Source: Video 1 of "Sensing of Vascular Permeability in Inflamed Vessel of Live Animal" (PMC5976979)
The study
The authors expose the cremaster muscle of living, anaesthetised mice, stimulate it to induce acute inflammation, and use two-photon intravital microscopy to follow vessel barrier function and neutrophils.

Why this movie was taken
It accompanies the paper's first imaging figure, which follows the permeability of an inflamed cremaster vessel over time. The mouse is LysM-GFP (GFP/+), so neutrophils are green; Texas Red dextran (70 kDa), injected intravenously, labels the blood plasma red; green over red looks yellow. The methods also list second harmonic signal in blue. The text says drops of fMLP (1 µM) were applied evenly to the muscle, but the video caption says CXCL2, so the stimulus is unsure. Single panel; printed clock from 0 to 30 min, 61 frames, so about 30 s apart if evenly spaced. Scale bar 30 µm. Some movement of the living tissue is possible.

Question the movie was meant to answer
Does the distribution of dextran inside and outside the vessel change during inflammation, and if so when and where, and what do the neutrophils do meanwhile?

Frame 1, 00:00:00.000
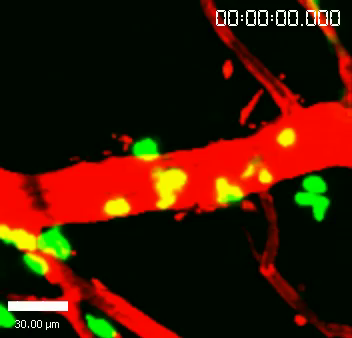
A venule of the cremaster muscle, roughly 30 µm wide, collects blood from several much narrower, capillary-sized branches. Its calibre, branching and associated neutrophils suggest a postcapillary venule, though flow direction cannot be judged from one frame. In such venules, endothelial junctions normally hold back most plasma macromolecules, including 70 kDa dextran. Inflammatory signals can loosen those junctions and make neutrophils adhere, crawl and cross the wall. Leakage and emigration often share this site but can be uncoupled, and the experiment probes how they relate here.

At the start, the barrier is largely holding: Texas Red dextran fills the vessels while the surrounding tissue stays dark. Small dextran-positive spots beside the wall could be early leaks, perivascular cells that have taken up tracer, or capillary pieces cut by the imaging plane. The lumen signal looks saturated, so modest plasma changes would be hidden.

Neutrophils are already engaged. Several LysM-GFP cells overlap the lumen, others sit at the wall or crowd the branch junction, and a small cluster lies outside the venule. Overlap alone cannot separate cells inside from those above or below it. Surgery or the stimulus has probably begun recruitment already, so this is not a truly resting baseline.

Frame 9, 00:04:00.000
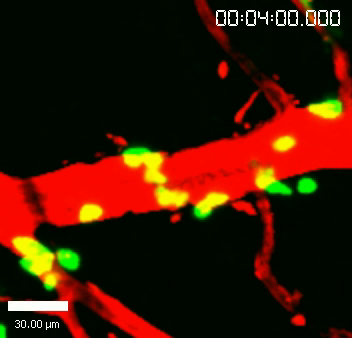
The neutrophils are crawling and repositioning along the venule, and the barrier has already slipped once. At 1:30-2:00 Texas Red dextran forms a haze outside the lower branch, beside its neutrophil cluster. It is brightest at the wall, fades over about 10 µm and is gone by 2:30, which suggests a small endothelial gap opening and closing. Elsewhere the tissue stays dark. One cell overlapping the lumen has moved about 12 µm along the vessel after allowing for tissue drift, roughly 3 µm per minute. That fits integrin-supported crawling and is far slower than rolling or free flow. A newcomer seen by 30 s near the upper branch stays, elongates and ends at the wall. The central cluster stretches into a chain across the vessel, suggesting cells are spreading apart.

Several cells are now at the vessel edge. One on the lower wall projects past the dextran outline, perhaps starting to cross or sliding around the vessel's underside, with no dextran escaping there. At the lower branch, a neutrophil separates from the wall into tissue on the side away from the haze, though it may already have been outside. Conversely, an extravascular cell migrates back toward the venule, possibly following perivascular chemoattractant.

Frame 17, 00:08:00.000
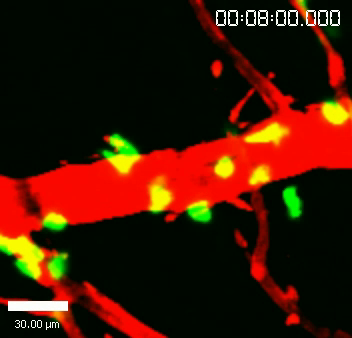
The barrier opens briefly again, now in the main venule. By 5:30, Texas Red dextran forms a faint haze in the tissue just outside the lower wall, beside the neutrophil that was already projecting past the dextran outline. The haze persists slightly farther out at 6:00 and is gone by 6:30. As at the lower branch, such a short pulse suggests a small gap that opens and reseals, after which the escaped tracer diffuses away; passing out of the imaging plane is also possible.

That neutrophil then shows more of its body beyond the dextran outline, consistent with diapedesis through or near the gap, though the images cannot say which caused which. On the upper wall, another cell extends branched protrusions into the tissue without a visible plume, so apparent exit and leakage are not tightly coupled.

Traffic is not only outward. The extravascular neutrophil that had come back to the wall joins a GFP-positive body at the side-branch origin, and by 6:00 nothing of it remains outside the dextran outline. It may have slid over or under the vessel; re-entry, reported in cremaster venules [PMC4504024], cannot be excluded. Its neighbour outside elongates and migrates away. New cells appear within the vessel outline near the upper branch, and the central chain has broken up.

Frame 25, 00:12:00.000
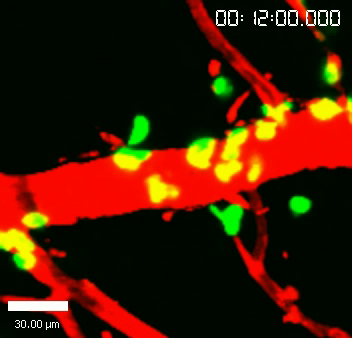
Neutrophil exit now completes without a matching leak. The neutrophil on the lower wall pinches into a dumbbell by 10:00, moves its body into the tissue by 10:30, and at 12:00 trails only a thin tail toward the vessel. This looks like a cell squeezing through a narrow pore and detaching its rear last, though sliding out from beneath the vessel would look similar. No dextran plume surrounds it, so endothelium probably seals tightly around the passing cell.

Another neutrophil appears dimly outside the upper wall near the upper branch at 8:30, probably above or below the focal plane, and comes into focus farther out by 11:00, again without a leak. Farther along that wall, one neutrophil stretches outward, its rear still touching a GFP-positive body flattened at the wall. These are probably two cells sharing one exit site.

A faint dextran haze appears briefly outside the lower wall beyond the side branch at 10:00-10:30, with no neutrophil beside it, further separating leakage from exit.

Meanwhile, more neutrophils arrive and bunch near the upper branch, while others occupy a narrow tributary. Local chemokine display or adhesion molecules could favour that segment.

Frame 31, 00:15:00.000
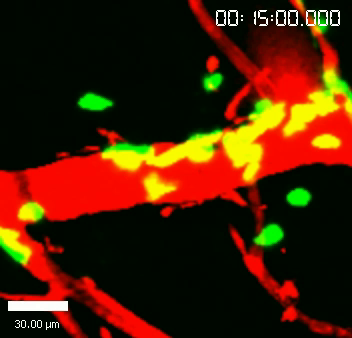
The barrier now fails strongly at one spot. Texas Red dextran seeps faintly through the upper wall, between the upper branch and the tributary, at 13:30-14:00. It becomes a bright plume by 14:30 and spreads roughly 30 µm into tissue by 15:00. Its brightness falls with distance from the wall, as expected if plasma is escaping from a local source and spreading by diffusion and flow. Probably endothelial junctions have parted there.

Neutrophils crowd this segment, and one lumen-overlapping cell merges in outline with its neighbour as the plume brightens. The haze came first, and no cell is seen exiting through it. Neutrophil-released mediators may have loosened the junctions, but local wall injury is also possible.

Other neutrophils pack into a near-continuous band along the upper wall, mostly without leakage. The stretched upper-wall cell detaches and migrates about 25 µm in 3 min, leaving the flattened cell behind, which supports two cells. The lower-wall emigrant reaches the side branch. Neither leaves a plume.

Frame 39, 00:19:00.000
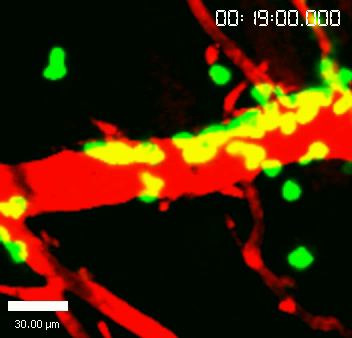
The large leak largely reseals while neutrophils still line the wall. The Texas Red plume stays bright at its base until about 17:00, so plasma was probably still escaping. The base then dims abruptly by 17:30 and only a thin haze remains at 19:00, as if the supply stopped and the escaped tracer dispersed. A small focal shift may contribute. Endothelial junctions probably closed; the neutrophils that bunch over the site by 19:00 might help plug it, but the dimming started first. Fainter hazes appear outside the upper wall farther along and outside the lower wall, suggesting weak leakage at other sites.

Emigration continues. One neutrophil reaches the lower wall by 18:30 and half projects beyond it at 19:00, with no bright plume; the cell across the vessel also pushes a tip past that wall. The two earlier emigrants each migrate roughly 20-25 µm farther into tissue, the lower one leaving the side branch, consistent with interstitial chemotaxis.

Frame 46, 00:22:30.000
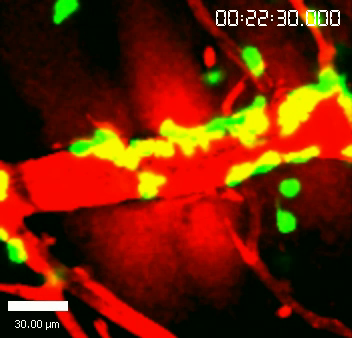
The venule's barrier now fails at several sites, so leakage is no longer confined to one hot spot. The weak upper-wall leak seen at 19:00 feeds a growing haze from 19:30, with a second patch farther along that wall, then brightens sharply at 22:00-22:30. Haze also returns at the upper branch and rises beyond the side branch from 21:00. Below the vessel, faint dextran at 21:00 becomes a burst at 22:00. By 22:30 it has spread about 50 µm but dimmed near the wall, where a dark line again separates it from the lumen. Endothelial gaps probably opened abruptly and partly closed, releasing a pulse of plasma. Dark bands in the upper haze may be muscle fibres excluding tracer.

Emigration and leakage remain only loosely matched. A neutrophil beyond the side branch leaves the wall by 20:00 without a bright plume and joins one already outside; one of the pair then migrates deeper from 21:30 as the earlier lower emigrant fades from the focal plane. The lower burst arises between neutrophils, with no cell seen crossing there. Above, a neutrophil bulges outward as the plume brightens, but haze preceded it. Another, perched outside the wall at the upper branch, migrates away. Accumulated mediators could be loosening junctions more widely; direct vascular effects of the stimulus or injury remain possible. The earlier upper emigrant migrates another 25-30 µm.

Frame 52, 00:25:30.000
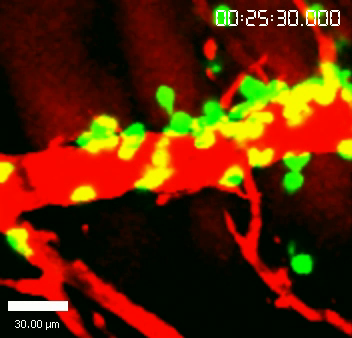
The venule largely reseals again while neutrophil exit accelerates. The dextran burst below the wall fades from 23:00 to a trace by 25:30. The upper plume stays bright at its base until 23:30, then dims, suggesting its gaps closed later. Escaped tracer probably disperses or drains once supply stops, but not equally everywhere: about half the upper haze and most of that beyond the side branch remain at 25:30. The side branch beside the lower leak brightens meanwhile, through better plasma filling or a focal shift; the latter could exaggerate the fading.

The neutrophil bulging into the upper plume pushes a rounded body into tissue from 24:00 and hangs by a thin stalk at 25:30, like a cell still pulling its rear through a tight pore. Its exit follows the leak's peak, so the opening may have eased its passage, but crossing does not sustain leakage. Neighbours along that wall also project outward, suggesting a shared exit region. Below, another neutrophil emerges by 24:00 and contacts one already outside, without a new plume. The cell that had left that extravascular pair migrates about 24 µm deeper, while another neutrophil appears within the lumen outline by 24:30, so recruitment continues.

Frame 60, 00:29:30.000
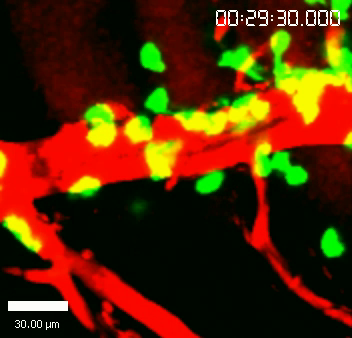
Neutrophils now leave the venule one after another from the same stretch of upper wall, without a new bright leak. The stalked neutrophil keeps its thin tether until 27:30, then by 28:00 the tether parts and the cell pulls in a ragged tail, ending about 15 µm deeper. Its rear probably took minutes to release. The GFP-positive body at its base then bulges out and by 29:30 lies beyond the dextran outline, so the stalk may have linked two cells following one exit route. Near the upper branch, neighbours separate into tissue and another extends on a stalk from the crowd. Below, a neutrophil beside the side branch shifts from overlapping the lumen to lying outside it, though focal changes blur the timing.

No new Texas Red plume accompanies these movements, consistent with endothelium sealing around crossing cells. The lower haze almost clears, but the upper haze and that beyond the side branch level off after a small loss. Earlier plumes cleared within minutes, so slow seepage may still balance clearance here, or tracer may be held between muscle fibres. Transient dark streaks along the lumen could be blood cells excluding plasma, or a shifted optical plane.

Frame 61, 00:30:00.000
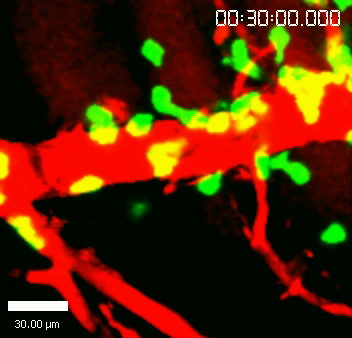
Neutrophil exit is still under way as the record ends, and the venule has not reopened with a strong leak. Near the upper branch, the stalked neutrophil frees its tail: within 30 s a gap separates its narrow rear from the crowd at the wall. Along the upper wall, the cell lying just outside is now joined by a thick neck to a GFP-positive body at the vessel edge. A follower is probably pushing out along the same route, though the neck could be the outer cell's own rear. Another neutrophil beside a capillary swings its body around and extends a small side protrusion, as if resampling direction.

The residual Texas Red haze below the wall near the side branch brightens very slightly, as does haze above the vessel and beyond that branch in the same frame. A shared rise fits a focal shift better than a new leak. Across 30 min, leakage came in local pulses that partly or largely resealed, while neutrophils accumulated and emigrated, often without visible plumes.

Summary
Inflamed postcapillary venules use their endothelium both to retain plasma and to let neutrophils out. In this cremaster vessel the two processes ran on different schedules. At 0 min Texas Red dextran stayed inside, although LysM-GFP neutrophils were already at the wall. They crawled at about 3 µm per minute. Brief leaks opened beside the neutrophil cluster at the lower branch (1:30-2:00), then at the lower wall of the main venule (5:30-6:00). A neutrophil already projecting past that wall by 4:00 appeared to finish leaving at 10:30-12:00 without a plume. Neutrophils then packed along the upper wall, mainly near the upper branch. A strong leak opened there at 14:30-15:00 and dimmed by 17:30. Leaks at several sites followed, peaking around 22:00-22:30, and the plume bases had dimmed by 25:30. From 24:00 to 30:00 neutrophils emerged repeatedly from the upper wall, some trailing thin stalks, without new strong plumes. Endothelium probably sealed around them. Haze below nearly cleared, but haze above the vessel and beyond the side branch levelled off, so a slow seep or trapped tracer remains possible.

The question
Yes, dextran distribution changes: it is confined to vessels at 0:00, leaks briefly at 1:30-2:00 and 5:30-6:00, strongly through the upper wall at 14:30-15:00, and at several sites above and below at 22:00-22:30. Haze remains at 25:30 and 30:00. Neutrophils meanwhile crawl, accumulate mainly along the upper wall (19:00) and move into tissue (25:30, 30:00). One cell outside moved back over the vessel outline by 6:00, though re-entry is unproven. The movie answers when, where and what neutrophils do fairly clearly, but only partly overall. It shows one vessel, without an unstimulated control; the saturated lumen hides plasma loss, focus shifts, and the stimulus is uncertain. It cannot show whether neutrophils cause the leaks.

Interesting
1. Leakage comes in pulses. Early ones lasted about a minute; larger plume bases brightened within about a minute and dimmed within minutes, suggesting endothelial gaps that open and reseal. Confidence is moderate, because focus shifts could exaggerate fading and some late haze persisted. In the paper's other movie, haze rises steeply near 30 min and stays high to 60 min, so resealing is not the only course. Fast z-stacks with labelled VE-cadherin and unsaturated dextran would test this.

2. Leakage and exit are loosely coupled. Some neutrophils left without plumes, and the 22:00 lower burst showed no crossing cell. Other work also treats them as uncoupled events [PMC12579809], with a contractile actin ring limiting leakage around crossing cells [PMC4737874]; mediators may open junctions elsewhere. I am fairly confident of the mismatch, less so of the mechanism. Neutrophil depletion or adhesion blockade, with wall-labelled 3D imaging, would show which leaks need neutrophils.

3. Neutrophils favour one stretch of upper wall and may share exit routes. A stalked cell at 25:30 was followed by another body emerging at its base, and linked bodies remain at 30:00. Local chemokine or a permissive wall gap could explain this. Confidence is moderate for the clustering, low for shared pores. Multicolour neutrophils with labelled endothelium, pericytes and chemokine would distinguish these.

